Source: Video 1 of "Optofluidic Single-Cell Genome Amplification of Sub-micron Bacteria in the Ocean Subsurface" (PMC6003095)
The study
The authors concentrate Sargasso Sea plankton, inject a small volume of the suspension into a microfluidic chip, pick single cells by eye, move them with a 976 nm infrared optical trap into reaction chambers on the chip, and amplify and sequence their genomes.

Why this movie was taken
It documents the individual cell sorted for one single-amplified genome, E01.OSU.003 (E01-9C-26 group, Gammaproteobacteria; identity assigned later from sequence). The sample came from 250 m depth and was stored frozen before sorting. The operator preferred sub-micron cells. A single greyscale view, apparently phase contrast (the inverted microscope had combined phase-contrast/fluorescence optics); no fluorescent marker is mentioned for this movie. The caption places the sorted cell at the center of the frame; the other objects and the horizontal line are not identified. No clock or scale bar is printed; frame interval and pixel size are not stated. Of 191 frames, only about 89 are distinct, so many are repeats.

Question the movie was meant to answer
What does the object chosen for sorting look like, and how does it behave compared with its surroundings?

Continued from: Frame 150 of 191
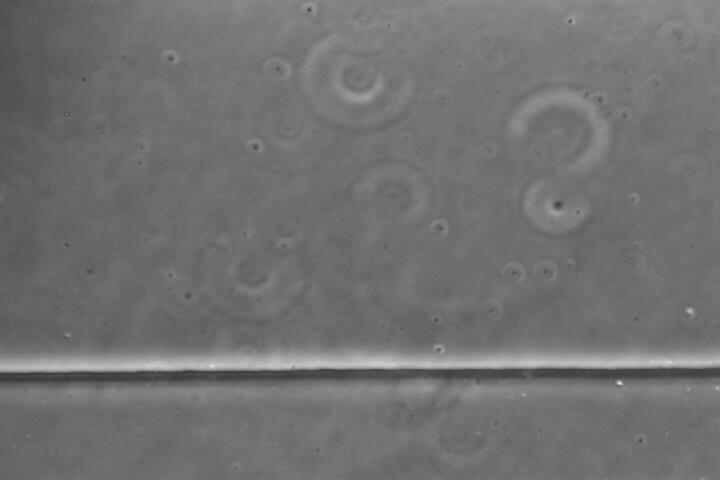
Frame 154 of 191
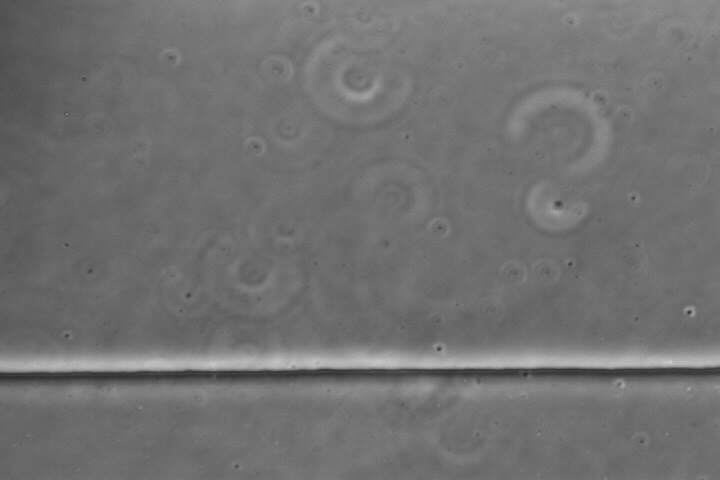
The candidate cell near the center becomes darker and more compact because the focal plane is moving back toward its depth. Its sideways shift is less than its own width, mainly away from the wall, and it continues the track of the jittering cell without a break, so this is very probably the same cell.

The attached neighbours change steadily without moving: the pair loses its cores and spreads into rings, while the speck beside it, those at and just inside the wall, and the bright particle beyond the pair gain dark centers. The candidate darkens as the pair softens, strengthening the case that they lie at different depths. A small step over so few frames is ordinary for Brownian motion and need not mean trapping. Recovered contrast again argues against leakage, but viability remains unknown.

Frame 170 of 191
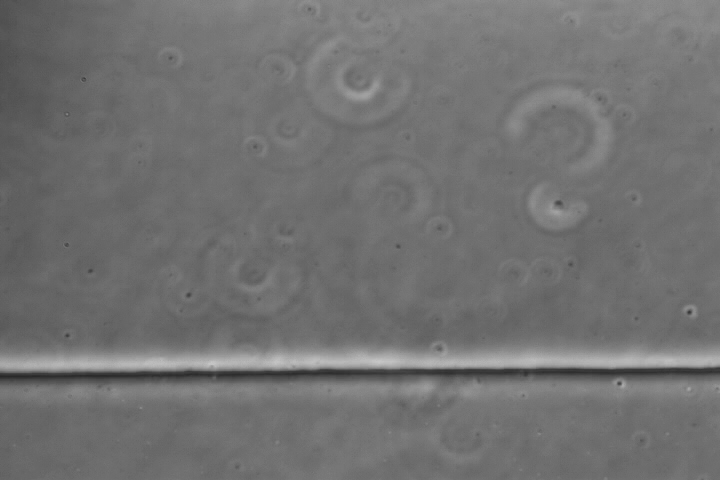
The candidate cell near the center keeps moving freely. It first edges slightly away from the wall, then moves back and steadily toward the paired specks' side. It ends two to three of its own widths from where it began, while the attached neighbours stay in place. Its dense cytoplasm also resolves into a compact, phase-dark body, nearly as dark as at any point in the movie.

Focus keeps travelling, mostly late: the pair fades further, and the speck beside it and those at and just inside the wall lose contrast. The candidate stays sharp through this. During an earlier sweep in the same direction it faded before the speck beside the pair, so it has probably changed depth relative to the attached objects. Brownian motion could do this in three dimensions. The renewed sideways trend and its staying in focus also fit slow drift or a trap carrying the cell, but no beam or capture is visible. Nothing requires flagella, and viability remains unknown.

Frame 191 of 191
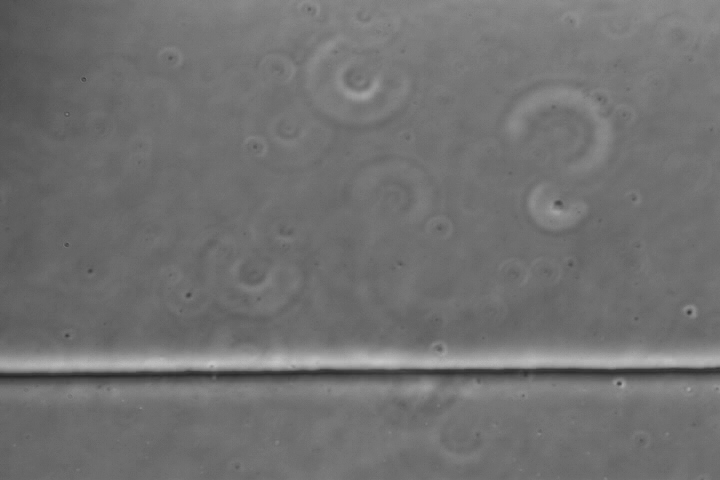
The candidate cell keeps wandering freely, and its path now turns. It first slips back about its own width away from the paired specks, then returns while moving mainly toward the wall, ending roughly three of its widths closer. The attached neighbours do not follow. This reversal argues against a trap carrying it steadily toward the pair. Brownian motion explains the irregular steps most simply, but the cell has now travelled about a dozen widths since its mid-movie recovery, more than random steps of this size usually add up to, so a weak local current or pull probably contributes. No flagellar dash is seen.

Late in the interval the cell pales and looks two-toned and elongated. The pair and the speck beside it barely change, so focus is nearly constant and the cell has probably moved in depth. A bright spot against its dark body is what it showed earlier when well out of focus, and a tiny stationary speck now lies beside it, so the outline is not good evidence for a rod or a pair of cells. Leakage cannot be excluded, but its earlier recoveries favour intact cytoplasm.

What sets the candidate apart is its mobility rather than its small, dark form. The movie ends without visible capture, and neither viability nor its Gammaproteobacteria identity can be read from it.

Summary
A sub-micron marine bacterium is a membrane-bound packet of dense cytoplasm, which makes it phase-dark and trappable by infrared light. The frame interval is unknown, so times here are frame numbers. From frame 1 to 10 the candidate cell near the center was as still as the attached specks. It started moving at frame 12, together with a change of focus. Two companion movies also begin with a motionless cell at nearly the same point in the view, so the trap probably held it and then let it go. From then on it wandered without a break: toward the wall and away from the paired specks until about 58, near the same place until 85, then about a dozen of its own widths toward the pair's side and finally toward the wall by 191. Repeated refocusing made it pale (26–62), invert to a bright dot (75–80) and recover (66, 85, 166). These recoveries argue against lysis. Brownian motion explains the irregular, reversing steps. The whole path is more extended than random steps of this size usually give, so weak drift or a weak pull probably contributes. No flagellar dash, division or capture was seen.

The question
The movie answers this well for behavior and only partly for appearance. The probable sorted object is a tiny, compact, nearly round, phase-dark body, best seen near frames 1, 19, 66, 85 and 166–187. Its appearance does not set it apart, since many neighbours look equally small and dark at the right focus (compare 58, 77 and 138). Its behavior does: after frame 10 it moves by roughly half its width or more between most distinct frames, while the attached neighbours keep their spacing. From 140 to 150, with focus constant, it is the only object seen moving in the field. It can be followed through the movie as very probably one cell; its position is least certain while it is pale or inverted, near 37–58 and 74–82. The movie does not show the trap beam, viability, true size or taxonomic identity.

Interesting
The cell's change from held to wandering (frames 10–12) looks like release from a trap, shown so that Brownian motion would mark the chosen cell. Confidence is moderate, because a broken surface contact would look the same. A record of laser power alongside the video, or repeated trap-on and trap-off cycles, would settle it.

The attached specks sharpen at several focal depths, as the pair and the speck beside it show in frames 58 and 138. If many are cells, picking mobile ones could favour less sticky members of the community. Attachment is well supported; their cellular nature is uncertain. DNA staining, and sequencing of attached and free cells with and without freezing, would test this.

The candidate changes depth on its own: it pales during steady focus (91–104 and 183–191), and near 170 it is sharp at a focus where it had been inverted near 75–80. This supports three-dimensional wandering with fairly good confidence. Diffusion of a 1 µm bacterium has been measured at about 0.45 µm²/s [PMC8401815], so timed, calibrated tracking at fixed focus with the trap off could give its hydrodynamic size. Fixed cells and beads in the same chamber would separate diffusion from drift, a weak pull or swimming.

The candidate sometimes looks elongated (frames 91–96) or two-toned (191). A rod, a dividing cell or two joined cells would matter for a "single-cell" genome, but confidence is low: it was then passing or beside tiny fixed specks, and defocus alone made it two-toned near 75–80. Higher-magnification focal stacks with DNA and membrane stains, plus checks for mixed strains in the assembly, would help.

